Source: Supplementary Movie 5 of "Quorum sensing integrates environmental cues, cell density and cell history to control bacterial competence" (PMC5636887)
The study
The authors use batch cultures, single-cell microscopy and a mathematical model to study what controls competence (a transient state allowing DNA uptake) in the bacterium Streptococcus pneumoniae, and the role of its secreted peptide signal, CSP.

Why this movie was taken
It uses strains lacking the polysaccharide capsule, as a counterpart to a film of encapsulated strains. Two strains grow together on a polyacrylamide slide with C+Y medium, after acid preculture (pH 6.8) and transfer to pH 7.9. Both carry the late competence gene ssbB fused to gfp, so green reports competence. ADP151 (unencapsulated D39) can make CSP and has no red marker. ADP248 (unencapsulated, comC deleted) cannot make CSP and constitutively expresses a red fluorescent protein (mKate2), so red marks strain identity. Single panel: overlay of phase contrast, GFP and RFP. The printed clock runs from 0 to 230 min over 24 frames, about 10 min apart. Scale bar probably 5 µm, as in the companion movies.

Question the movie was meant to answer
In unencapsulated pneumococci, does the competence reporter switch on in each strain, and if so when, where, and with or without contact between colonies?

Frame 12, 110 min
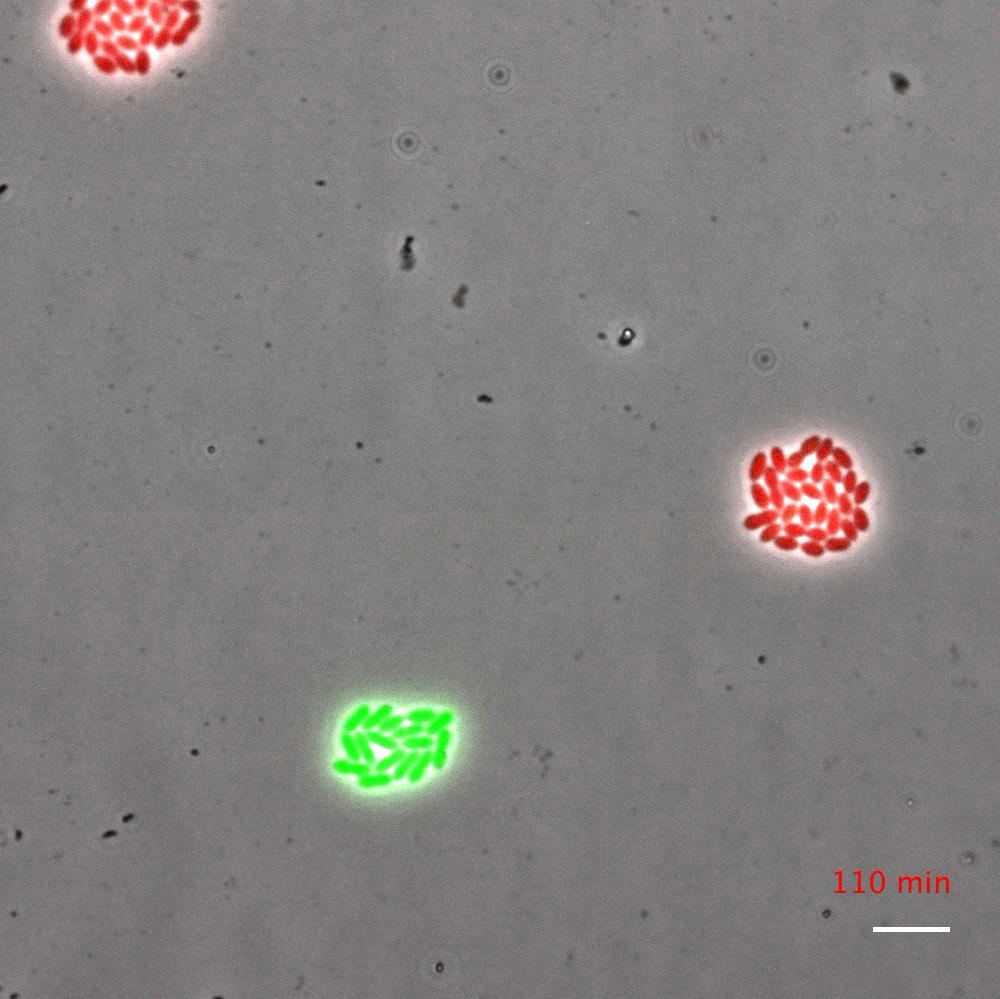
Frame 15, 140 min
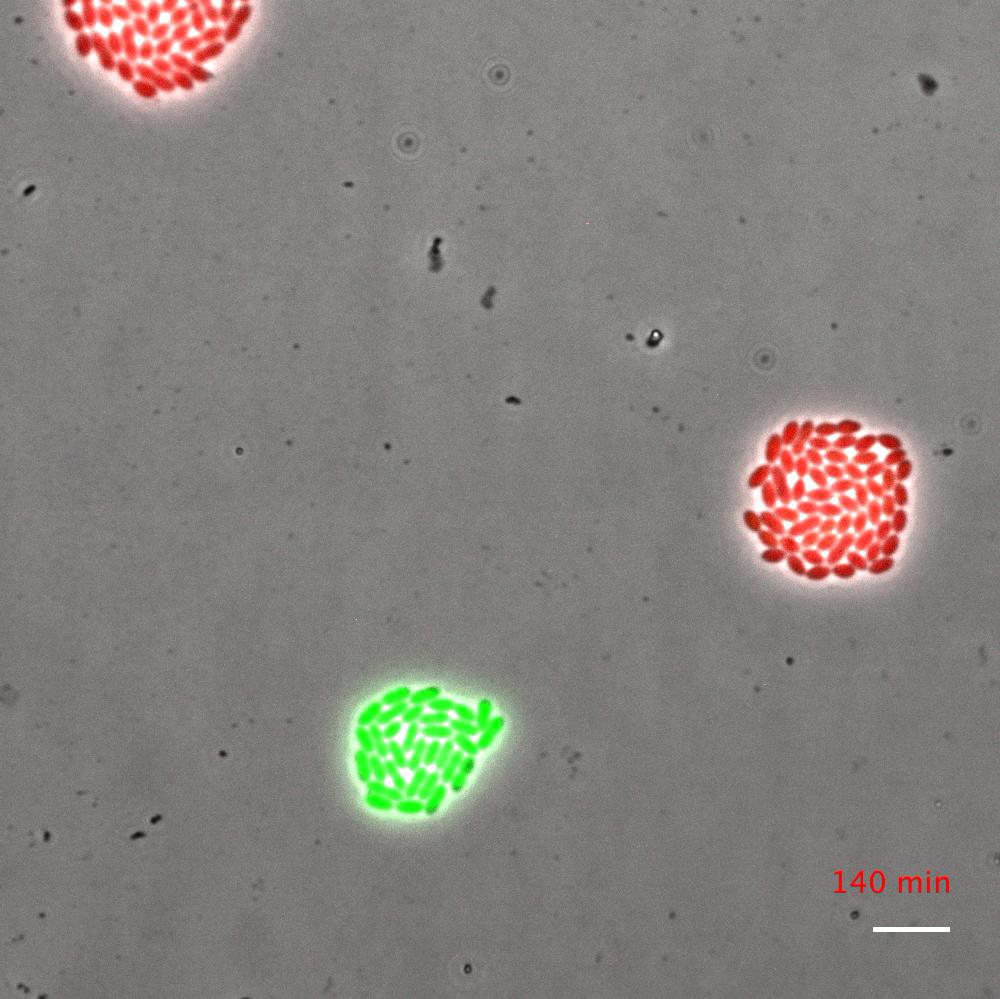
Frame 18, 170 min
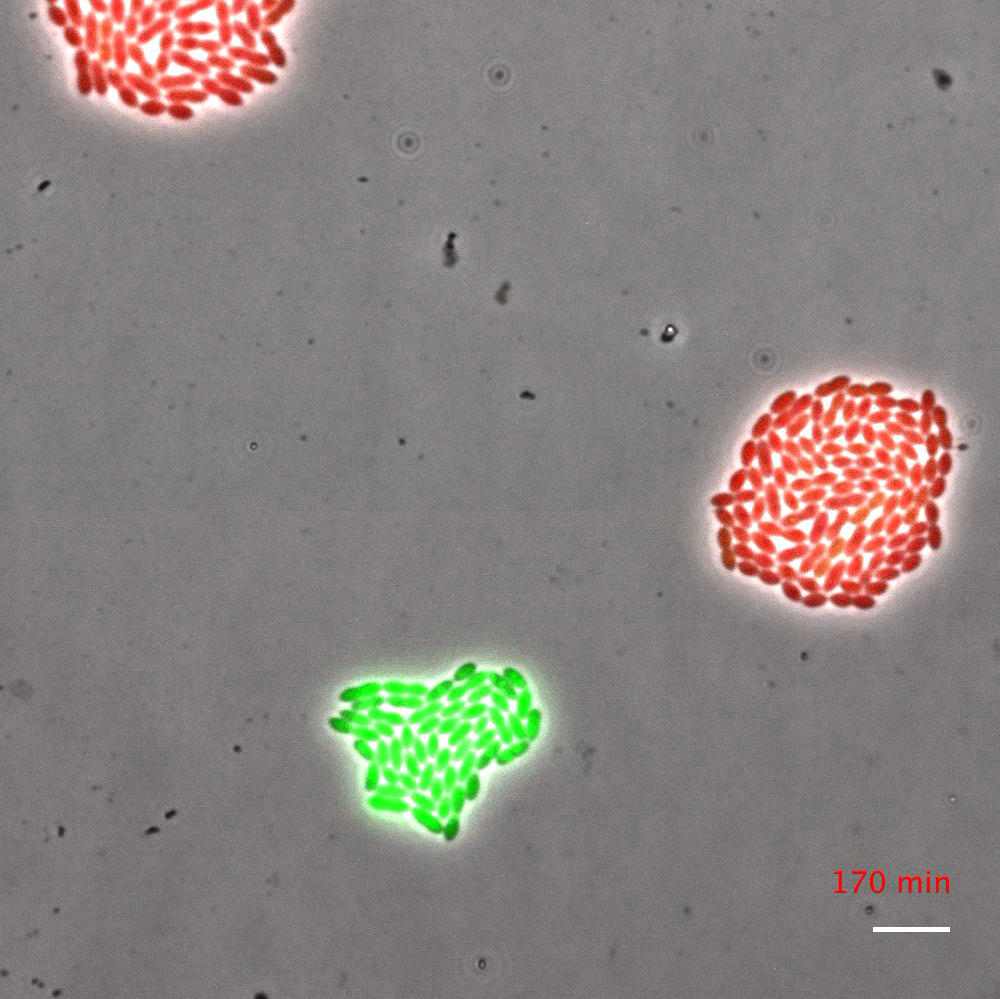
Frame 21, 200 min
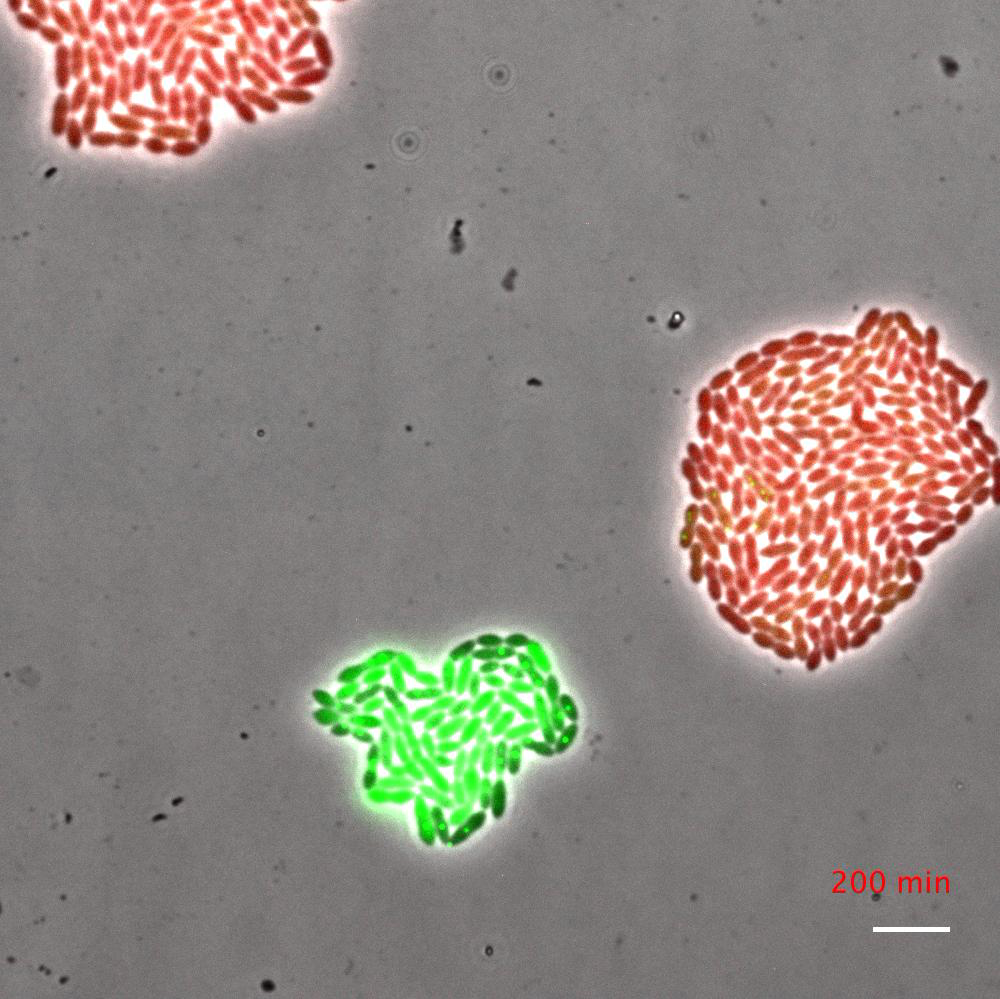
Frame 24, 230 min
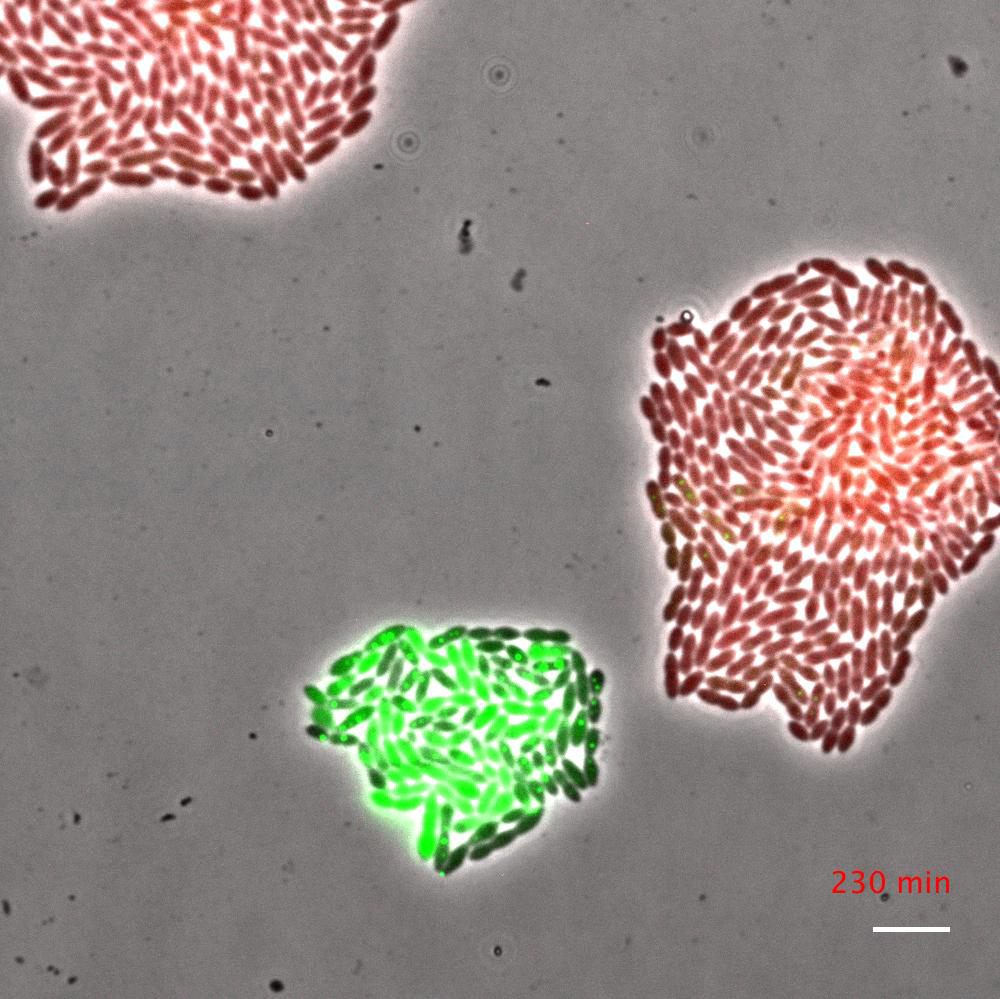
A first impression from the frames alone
A comC-deleted receiver switches on the late competence reporter weakly, late and without contact in an unencapsulated background. Seen: one ADP248 cell on the facing flank is faintly tinted by about 110 min, clearer cells appear at 150-170 min and focus-bearing cells by 190-200 min, while a cell-free gap to ADP151 remains throughout. Known: ADP248 cannot make CSP but should sense it. Inference: some CSP crosses the gap, but too little or too late to trip most cells. The lag behind ADP151's switch (frame 10) is tens of minutes, far longer than free diffusion over about 20 µm needs. The limit is then probably release, dilution or a slow threshold, or cell-shed material rather than a burst of free peptide. A strictly contact-dependent view does not predict this response. Peptide-independent firing in ADP248 is not excluded, because there is no film of ADP248 alone.

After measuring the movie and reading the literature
Signal-less bacteria turn weakly competent without touching neighbours
In one film, two colonies of pneumococci that cannot make the competence signal switched on their competence reporter weakly and late, the fully visible one without touching the signal-making colony; the authors report this themselves, and each colony brightened as a whole rather than from its nearest edge.

First, what is missing: no film of the capsule-free comC- strain alone and no second field. So the cause is inferred from one source and two receiver colonies.

Pneumococci lacking comC cannot make the peptide CSP but should respond to it. The first reader saw such receivers, without capsules, turn faintly green late and without touching the CSP-making colony. That is real, and it is what the authors made the film to show.

Subtracting blue from green leaves the reporter. The ADP151 source switches on between 80 and 90 min and saturates by 100 min. The near ADP248 colony shows a small, tentative step at 100-110 min and rises securely from 140-150 min to a peak at 190 min, about a tenth of the clipped source. At 190 min, 97 of 100 near objects exceed 9 units, against 10 of 9067 in the two films of encapsulated comC- cells alone, with the caveat that gain may differ between films. The gap shrinks from 24 to 4.3 µm but never closes. Bleed-through and glow fail as main causes: red falls while green rises, the gap is dark, and the paper's separate GFP panel shows the signal.

Two parts of the reader's account fail. One brighter cell lies on the facing side at 110 min, but over the next 40 min the brightest cells lie on the away side, and closeness does not predict brightness in either colony. And most cells respond, with clusters of brighter, perhaps related, cells.

The reader missed the far ADP248 colony, about 48 µm from the source. It half-rises at the same time as the near one, though it starts about 6 min later and stays dimmer. A shared, slowly rising CSP pool fits; so does a colony-age effect without CSP, and a modest distance effect is not excluded.

The delay need not mean CSP retention. In encapsulated Movie 2 the receiver follows within one frame, but its source was 18 rather than 31 µm away. Scaled by source size and distance, the near colony reaches Movie 2's level at about 140 min. The far colony does not fit this, and one pair each cannot decide it.

Supplementary Fig. 6b shows this field at 210 min with both receivers dimly green; legend, text and movie description state propagation without contact. Domenech 2018 reports a later, smaller comC- response to a CSP-retaining donor. Prudhomme 2016 argues for contact in unencapsulated cells. As far as I searched, only the kinetics are unprinted: a modest, uncontrolled detail.

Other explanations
1. Red bleed-through or source glow. Against: red and green diverge, red-only films stay near background, gap dark, separate GFP panel shows signal. For: red and green correlate within the colony (r 0.3-0.5), and 10 of 3753 objects in Movie 4 pass 9. About 3% for the main rise; about 25% that the 100-130 min step is partly display or compression.
2. CSP-independent firing of ADP248 with colony age. For: both receivers half-rise at the same minute at unequal distances, with no gradient. Against: encapsulated comC- films dark to 170 min with bigger colonies, and batch supernatant data. Capsule-free comC- alone not filmed. About 12%.
3. Capsule loss makes cells retain CSP (authors' suggestion from batch data; contact school). Compatible with a weak, late response, but the larger spacing explains the near lag as well. Not separable; about 30% that it contributes (can coexist with the main explanation).
4. Shed cell material rather than free peptide: neither shown nor excluded; about 10%, inside the main explanation. Filtered supernatant activity does not exclude vesicles.
5. Contact outside the field: not for the near colony to 190 min; possible for the far colony, which is cut by the edge.

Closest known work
Nearest: PMC5636887 (source; opened): same result, strains and field. Left over: only the kinetics and the comparison of the two receivers.
PMC6289044 (opened, passages): Domenech 2018 repeats the encapsulated mixed experiment; comC- cells switch in the same time frame with or without touching. With a lytB mutant donor, comC- cells respond roughly 40 min later and fewer activate, ascribed to less CSP in the common pool. Same kind of weak, late response; differs in donor (chaining, not capsule loss).
PMC4927155 (opened, passages): Prudhomme 2016, unencapsulated liquid cultures; CSP mainly retained on cells, comA- cells across a 50 kD membrane did not respond. Opposite conclusion.
PMC11237056 (opened, passages): 2024, restates contact propagation in unencapsulated cells and notes the dispute.
PMC7350252 (opened, passages): CSP in microfluidics; DprA-GFP, another late competence fusion, forms bright foci, so focal signal is not surprising.

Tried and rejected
Red bleed-through (pre-switch regression, red/green divergence, red-only films in all 18 frames each, separate GFP panel): rejected for the main rise. Source glow: rejected. Facing-side gradient: not found in either colony; the same segmentation does find bright-cell clustering and the Movie 2 switch. Two distinct populations: skewed, with some bimodality coefficients above 0.55 (near, 100-130 and 230 min; far, several frames), so not settled. Strict synchrony of the receivers: weakened by the later quarter-rise of the far colony. Capsule loss as needed for the lag: not required for the near colony. Production rates turn negative after 200 min while red also fades, so the fall is not purely shut-off. First draft overstated the control maximum as 9.0; it is 10.4 over all frames.

